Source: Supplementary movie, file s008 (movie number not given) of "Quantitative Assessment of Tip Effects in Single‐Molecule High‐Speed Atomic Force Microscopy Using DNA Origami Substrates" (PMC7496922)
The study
The authors ask whether the rapidly scanned AFM tip affects protein-ligand binding. Triangular DNA origami on mica, in liquid, carry biotin at six sites: one biotin in the centre of each of the three sides (monodentate) and a biotin pair at each of the three corners (bidentate). They are incubated with excess streptavidin for at least 1 h, then imaged continuously for about 10 min.

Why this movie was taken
It is one of a series with different line rates and set point ratios. The printed clock (about 51 s per frame, 512 lines) fits a line rate of 10 Hz; the set point ratio (0.7, 0.8 or 0.9) is not certain. No cells, no fluorescence: colour presumably shows height, brighter being higher. Streptavidin appears as small bright spots on the triangles. Single panel, about 1 × 1 µm, free amplitude 3.3 nm, 12 frames, clock 51 to 614 s. Scale bar 200 nm.

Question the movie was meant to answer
Does the streptavidin occupancy of the two kinds of site change during continuous scanning at this setting, and if so where and when?

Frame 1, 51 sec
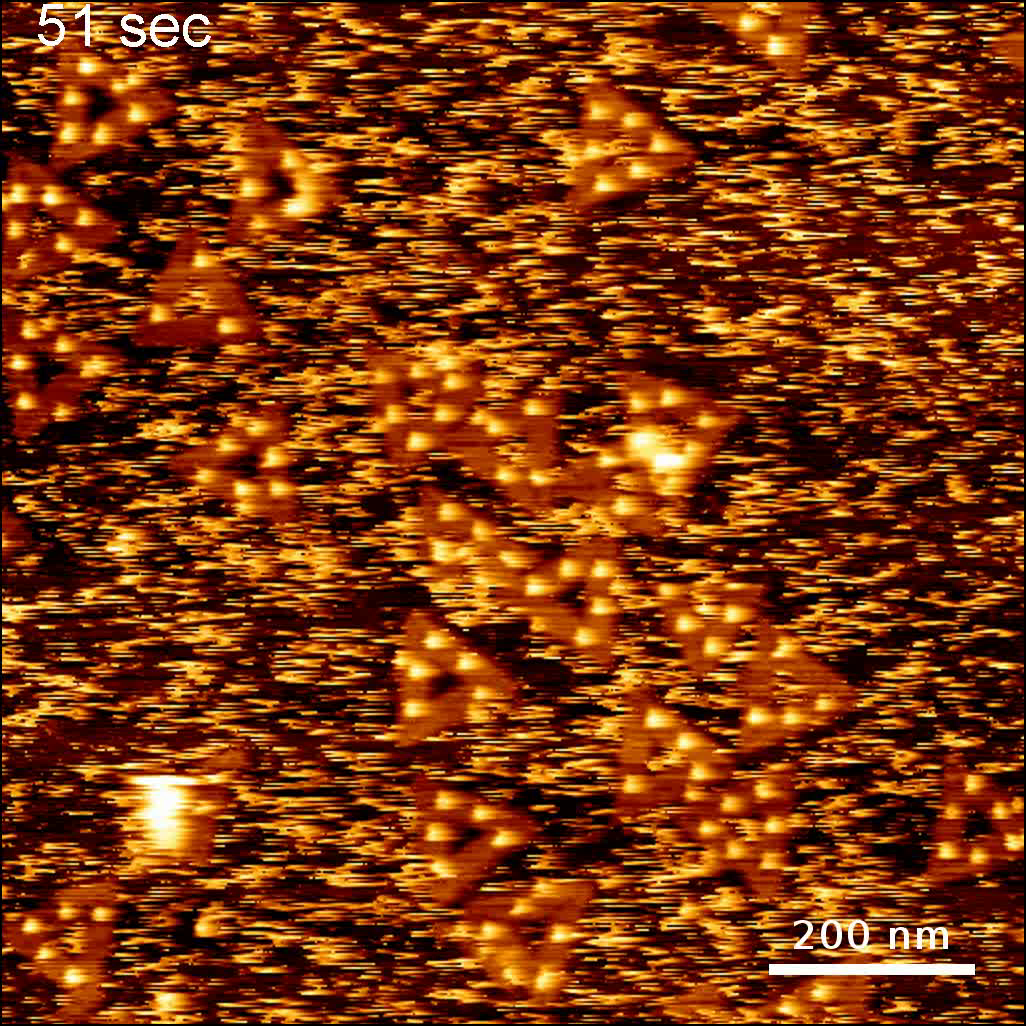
Each DNA origami triangle is a flat scaffold lying on mica, presenting biotin at six addresses to streptavidin, a tetrameric protein with four biotin pockets. At a side centre, one biotin holds the protein; at a corner, two neighbouring biotins can occupy two pockets of the same tetramer, so one tether can hold it while the other rebinds. In solution, biotin–streptavidin bonds typically last for hours or longer, so substantial loss within ten minutes would point toward the tapping tip pulling or pushing the protein off. The monodentate sites should be the more vulnerable, although free streptavidin could refill any that empty.

At the start, binding is extensive but incomplete. Many triangles carry five or six discrete raised proteins around the central opening, while some carry fewer. One well-isolated triangle toward the upper left holds streptavidin only near its three corners, with bare sides, as expected if bidentate attachment is more secure; whether those side sites never filled or were already stripped cannot be told from one scan. Between the triangles, short streaks along the scan lines probably come from unbound streptavidin moving on mica faster than the tip can trace it. A few much taller masses, one on a triangle, are probably aggregates and hide any sites beneath them.

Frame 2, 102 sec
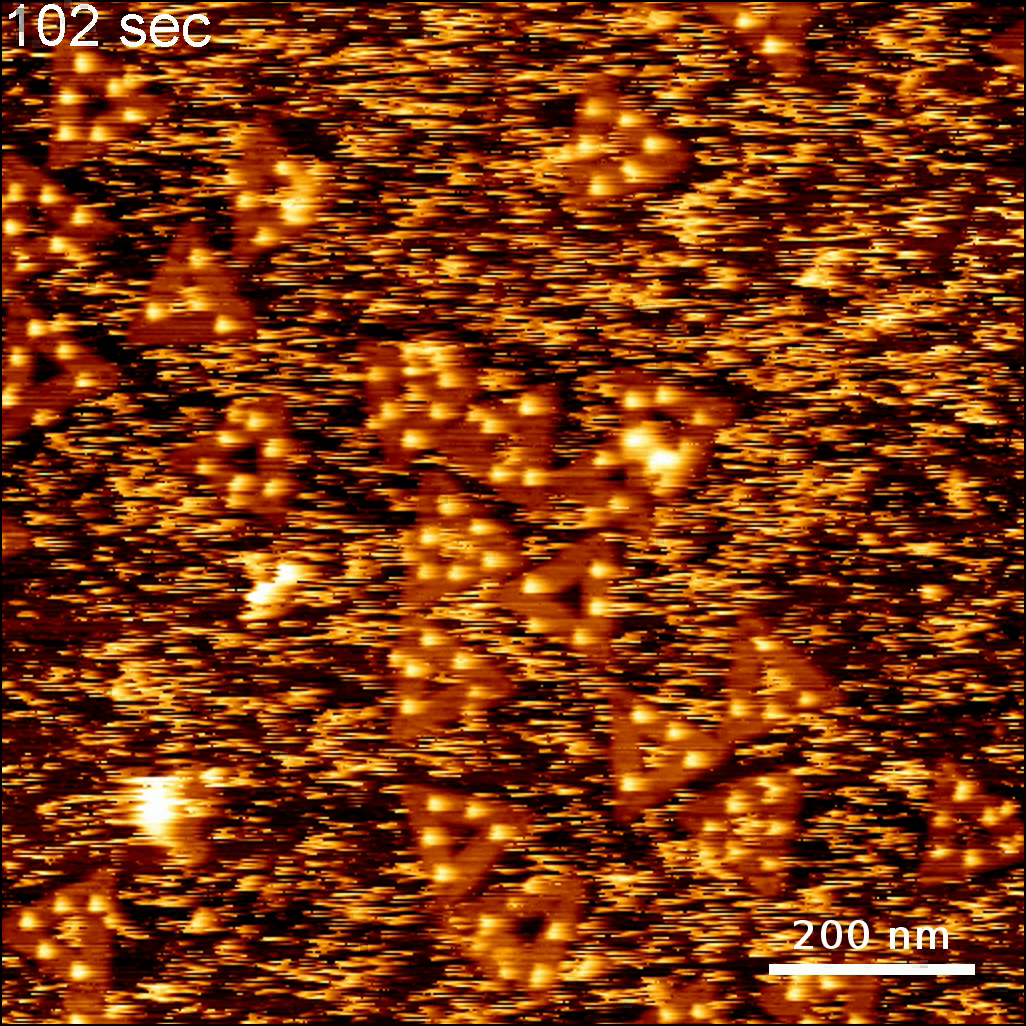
Most streptavidin stays bound over this interval, and the clearest changes involve whole origami. Well-separated triangles, such as those at the upper left and upper right, keep their protein patterns, side centres included. The isolated triangle still holds its three corner proteins and has not visibly refilled its sides.

One triangle below and right of the centre, carrying about four proteins, has vanished from its place, and its neighbours have shifted. A left-edge triangle has turned clockwise with its proteins still attached. Origami are held to mica by many weak, usually cation-bridged contacts, so tip forces or thermal motion could free a scaffold without breaking biotin bonds. The missing triangle is therefore not evidence of unbinding.

The best candidate for true release is a protein missing from the upper side centre of a central triangle, a monodentate site, while its neighbours remain. One scan cannot separate loss from brief displacement. A new tall mass on the mica is probably a settled aggregate.

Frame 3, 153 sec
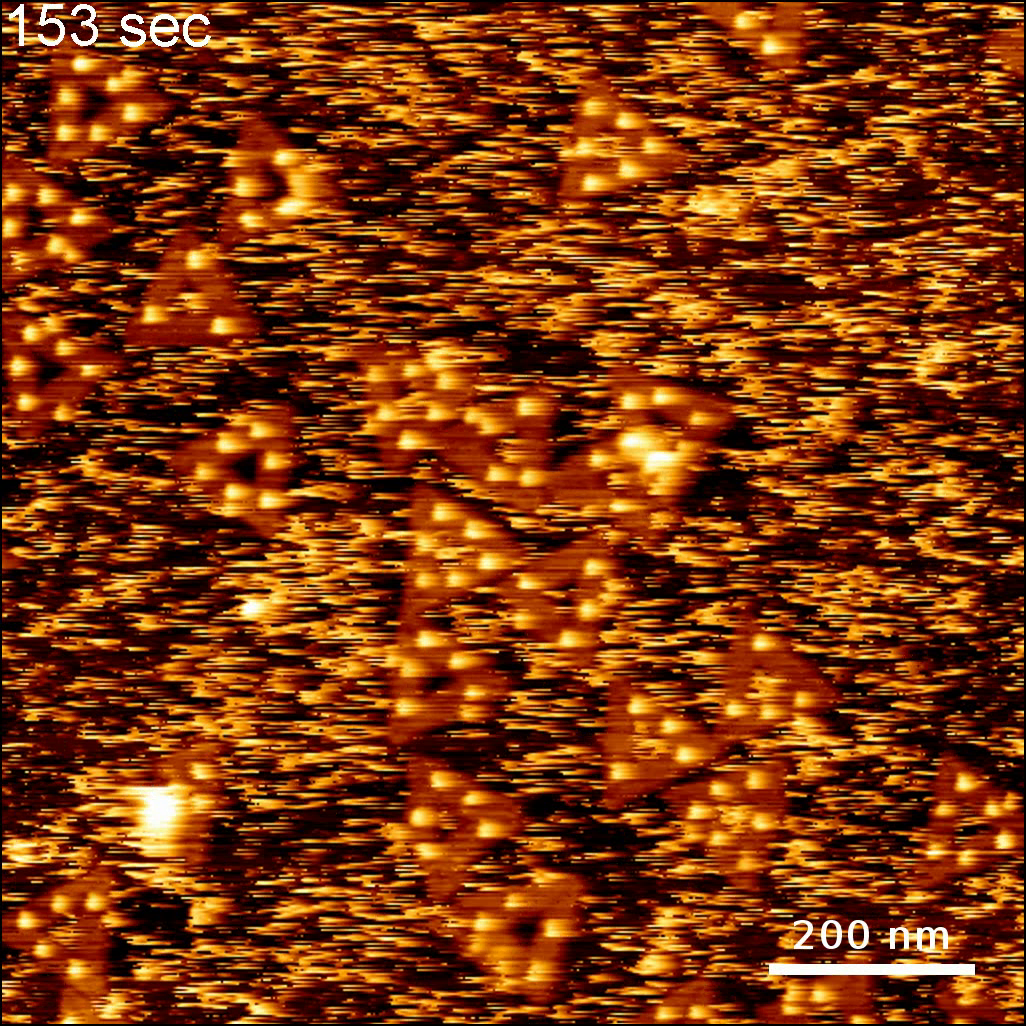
Streptavidin stays on its addresses over this interval while several scaffolds move beneath it, so the mica contacts are giving way more readily than the biotin bonds. The left-edge triangle swings back counterclockwise with its six proteins aboard, and the lower-centre triangle slides roughly 20 nm toward the top of the field with its five. Single-biotin links at side centres probably survive because the protein rides with the DNA; tip drag or thermal motion could cause the slipping.

Well-separated triangles at the upper left, upper right and left of centre also keep their side-centre and corner proteins. The isolated triangle keeps its three corner proteins without clear side refilling. On the central triangle, no distinct protein has returned to the upper side centre, which favours real release there over brief displacement, though its blurred outline leaves doubt.

The tall mass I called settled on the mica has largely gone, so it was only loosely held.

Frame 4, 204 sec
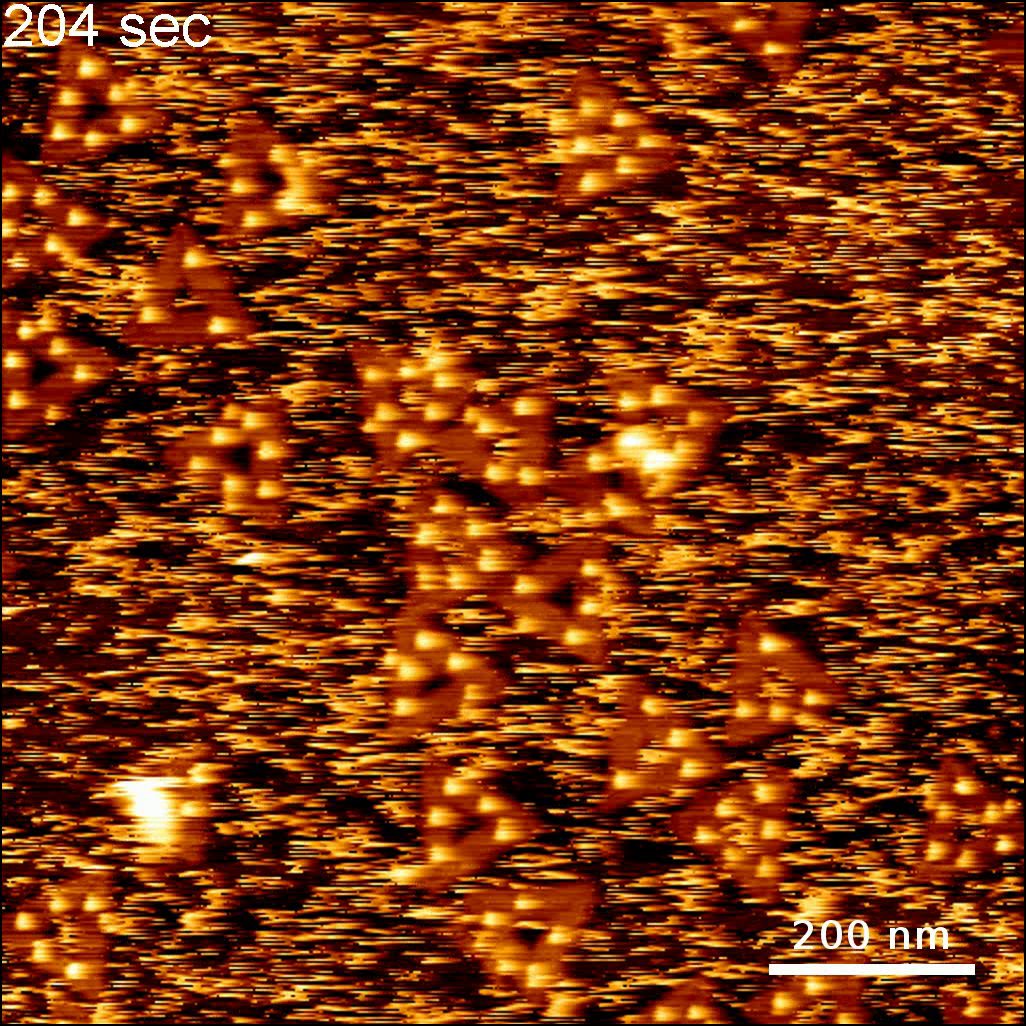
Most streptavidin stays bound while scaffolds keep creeping and turning on mica. The upper-left triangle turns about 9° clockwise with all six proteins, the six-protein triangle left of centre shifts about 10 nm as a unit, and the three neighbours at lower right move with their complements intact. Proteins on single biotins travel with the DNA, so this is weak origami–mica adhesion rather than unbinding.

The central triangle is now sharply outlined and its upper side is still bare, while its other five addresses are filled, the lower side more weakly than the rest. This strengthens the case for lasting release from the upper monodentate site without rebinding from solution. The triangle just below and to its left is not a second case: its lower side centre has been bare scaffold since the first scan, and the raised streak near that edge lies outside the expected address. That vacancy predates the movie, so a missing biotin or an earlier loss would look the same.

On the lower-centre triangle, a sixth raised feature lies at the extreme tip of the bottom-left corner, beyond the expected address, and is probably loosely held protein rather than refilling. I see no clear loss from a bidentate corner.

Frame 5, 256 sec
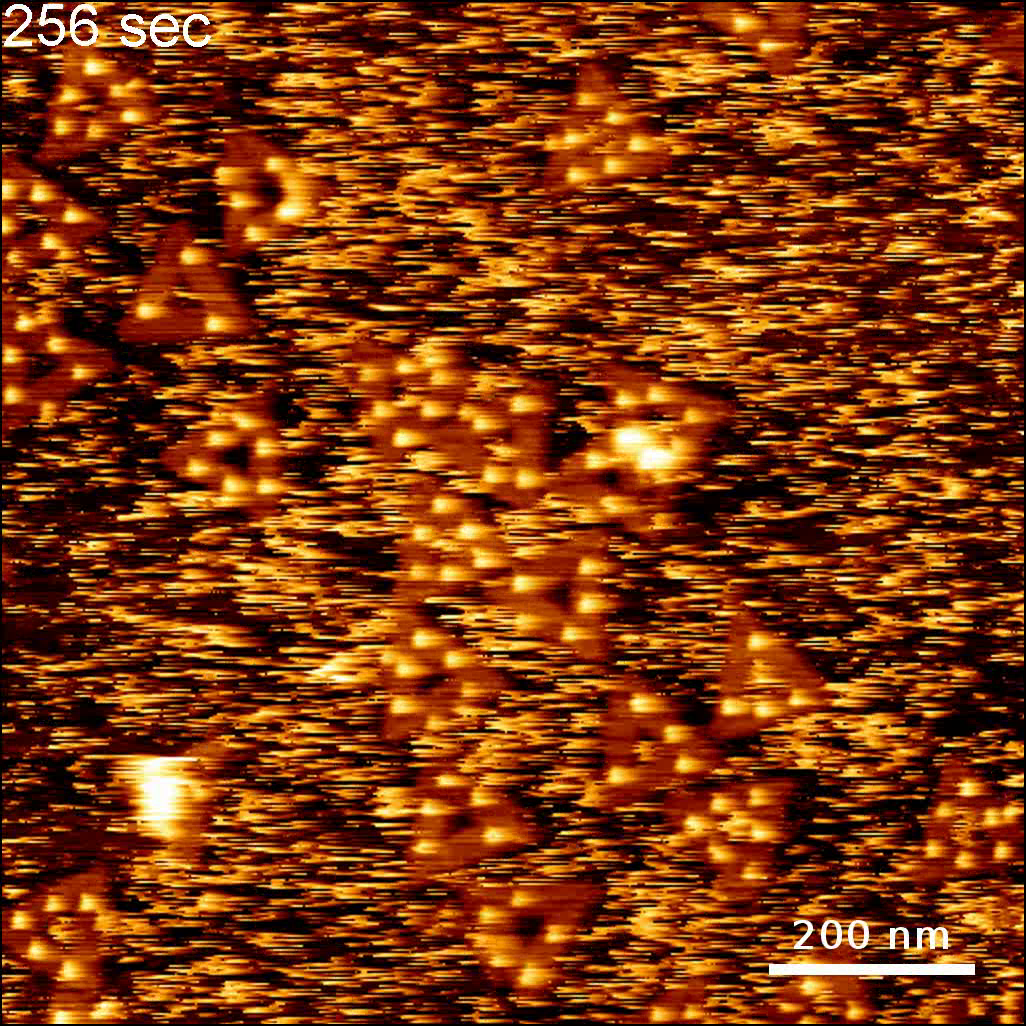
Streptavidin occupancy is largely steady over this interval, while the scaffolds keep drifting on mica. The four-protein triangle at right slides roughly 10 nm leftward with its lower-side protein, a single-biotin site, still aboard; a few nanometres of that are shared with the other origami. Near the top left, the triangle with a thick raised arc along its right side shifts about 10 nm downward and takes the arc with it. The arc still joins the proteins on that side, so it is probably extra material bound to the scaffold, not a smear made by motion during one scan. The six-protein triangle left of centre also keeps its full set.

The upper side of the central triangle remains bare, a third scan without clear refilling, which further favours lasting release. Its lower-side protein is distinct. The triangle just below and to its left still has the bare lower side it began with. On the lower-centre triangle, the extra feature at the corner tip has gone while five proteins remain, as expected for loosely held material.

At lower left, the tall aggregate has changed shape and the proteins beside it are no longer distinct; masking or scaffold disruption could explain this, so I would not count them as unbound. No bidentate corner shows clear loss.

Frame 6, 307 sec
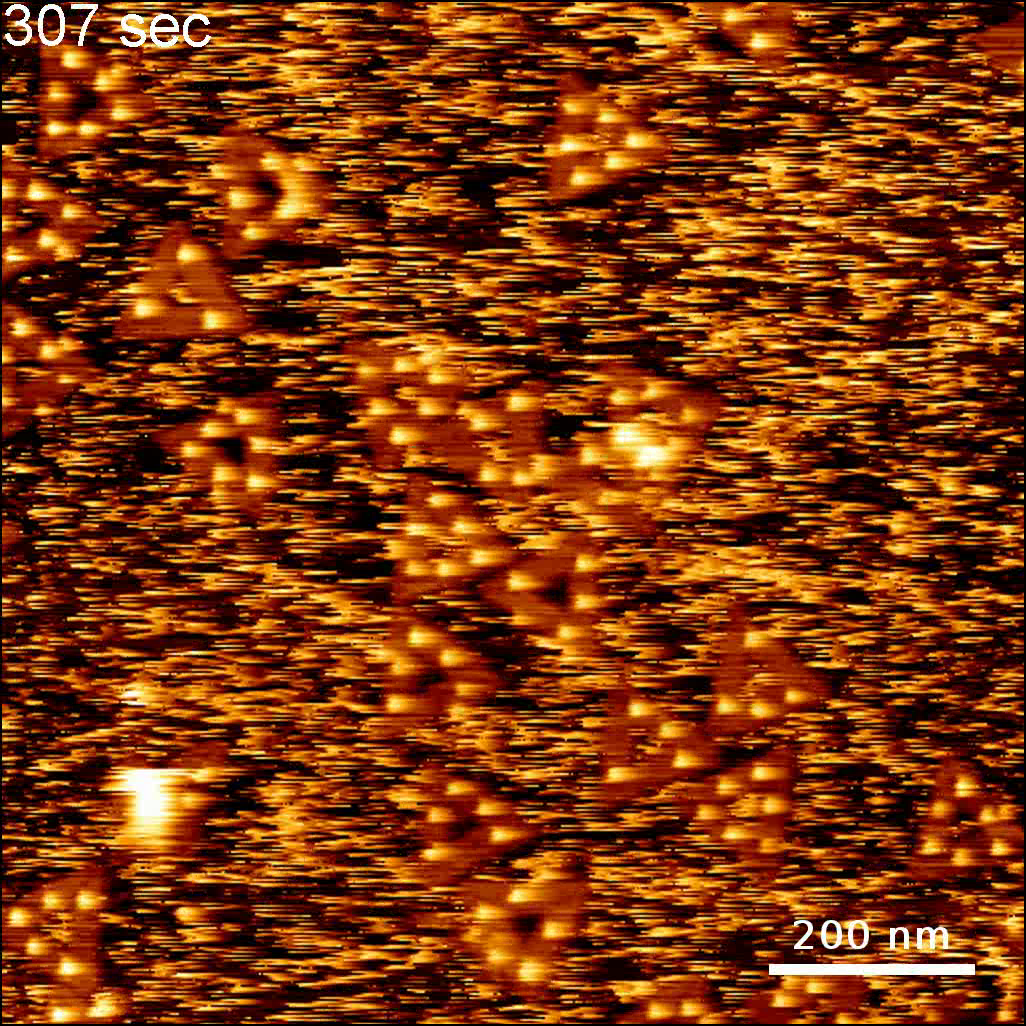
Scaffold mobility dominates again, and most streptavidin stays on its biotins. The six-protein triangle at lower right slides roughly 20 nm toward the top of the field and turns counterclockwise with its full set, and the upper-left triangle turns about 8° counterclockwise with all six. The lower-centre triangle shifts about 10 nm with its five, so single-biotin links still tolerate scaffold movement.

On the central triangle, the upper side stays bare. The protein on its lower side, another monodentate site, looks fainter than in the last scan, but it is no fainter than it was at 51 s and its neighbours have dimmed a little too. Tilting or poor tracking of that edge therefore explains it better than detachment. The neighbour below and to the left keeps its five proteins and its long-standing bare lower side.

The left-edge triangle shifts partly out of view, so its missing proteins cannot be counted as losses. The raised arc near the top left still joins the proteins on that triangle's right side. No bidentate corner shows clear loss.

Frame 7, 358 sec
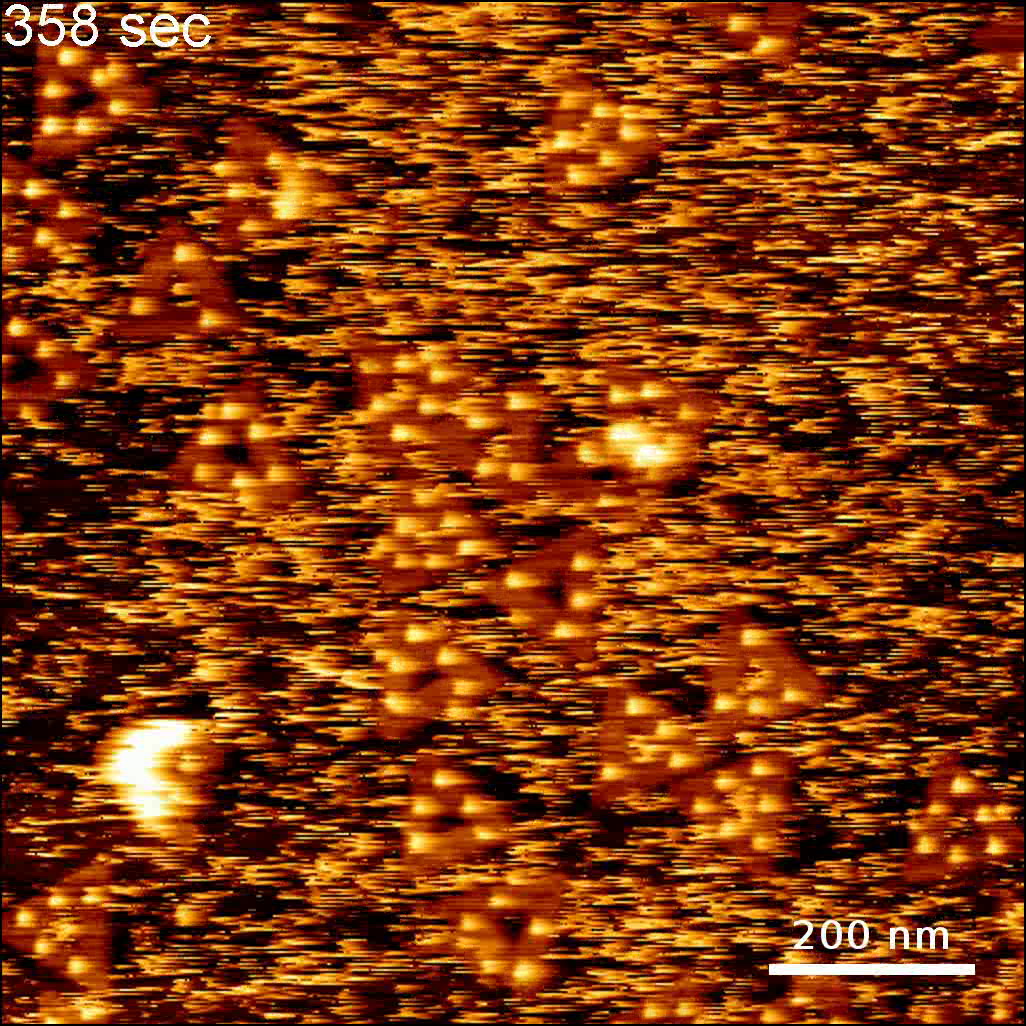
Whole-scaffold rotation is the main event. The six-protein triangle left of centre turns by roughly 27°, apparently counterclockwise, and all six streptavidins turn with it, so even its single-biotin links survive while its mica contacts give way. The lower-centre triangle also reorients, by about 9° clockwise, with five proteins still aboard. The six-protein triangles at upper right and lower right keep full sets, and the isolated triangle still has three corners filled and bare sides.

On the central triangle, the left corner, both right corners and the right side remain filled. The lower-side protein is faint but still raised at its address, at the same level as in the last scan and in the first, so I do not count it as a loss; it may sit lower or tilt more than its neighbours. The upper side stays level with bare scaffold, which shows what a truly vacant address looks like here. The neighbour below and to the left still has no protein on its lower side, as at the start.

The tall mass at lower left has become a broad crescent around a small raised feature, probably a deformable aggregate being rearranged by the tip or its own motion. It masks any sites beneath. No bidentate corner shows clear loss.

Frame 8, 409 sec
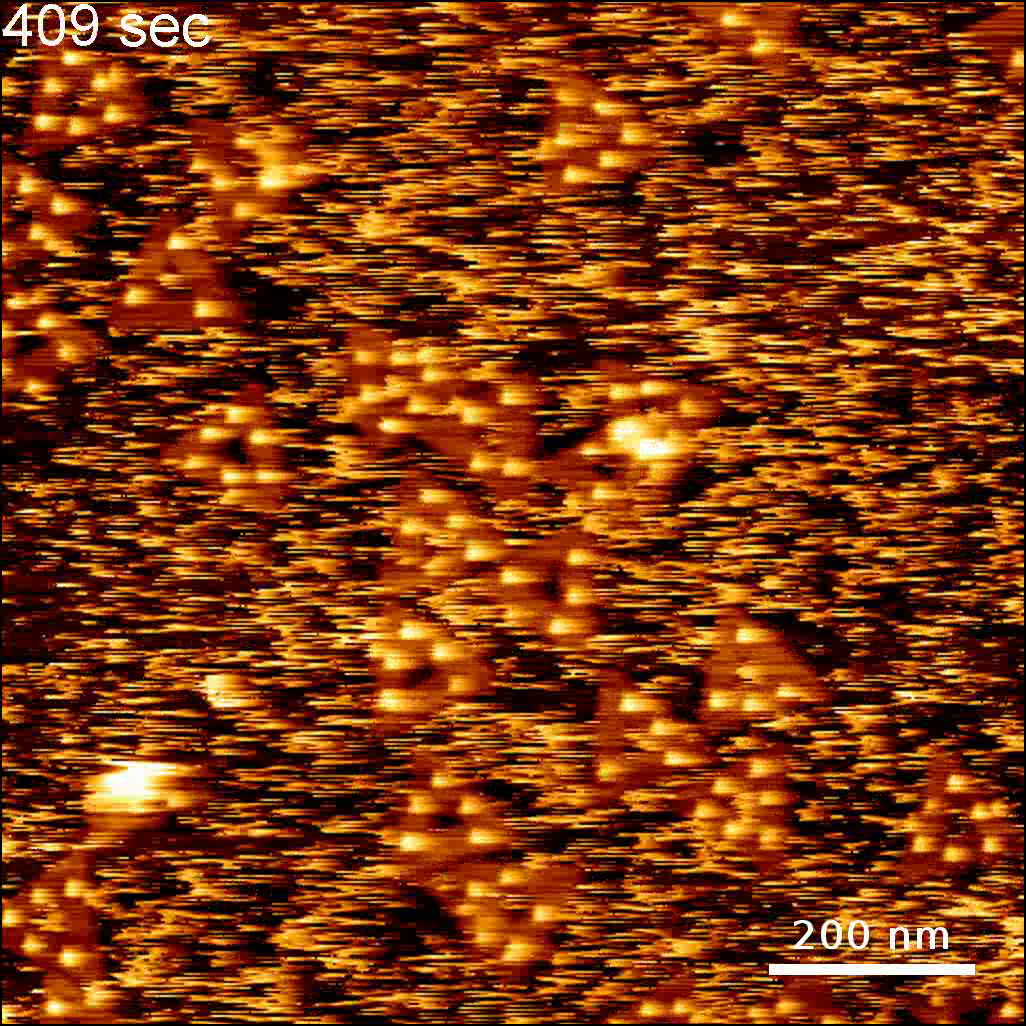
One bidentate corner becomes hard to read, while the other addresses hold. The triangle directly above the one with the bare lower side keeps clear proteins at its top, right corner and two upper side centres. Its lower-left corner protein has faded, and the adjacent lower side-centre protein is blurred but still raised. A change confined to that streaked edge fits tip drag, lifting or poor tracking as well as release, so this needs another scan.

The triangle below keeps its five proteins and its original vacancy. On the central triangle, the lower-side protein is more distinct again, which argues that its recent faintness was a matter of tilt or tracking; the upper side stays bare.

The triangle left of centre swings about 12° back clockwise with all six aboard, and the upper-right one keeps six. The bottom-centre origami slides about 20 nm toward the top of the field. Near the top left, the triangle carrying the raised arc begins to turn counterclockwise, by roughly 20°, with the arc moving as part of it. Mica contacts are thus yielding on several scaffolds at once without taking proteins off. The crescent aggregate has compacted and a smaller mass has appeared nearby, possibly a fragment.

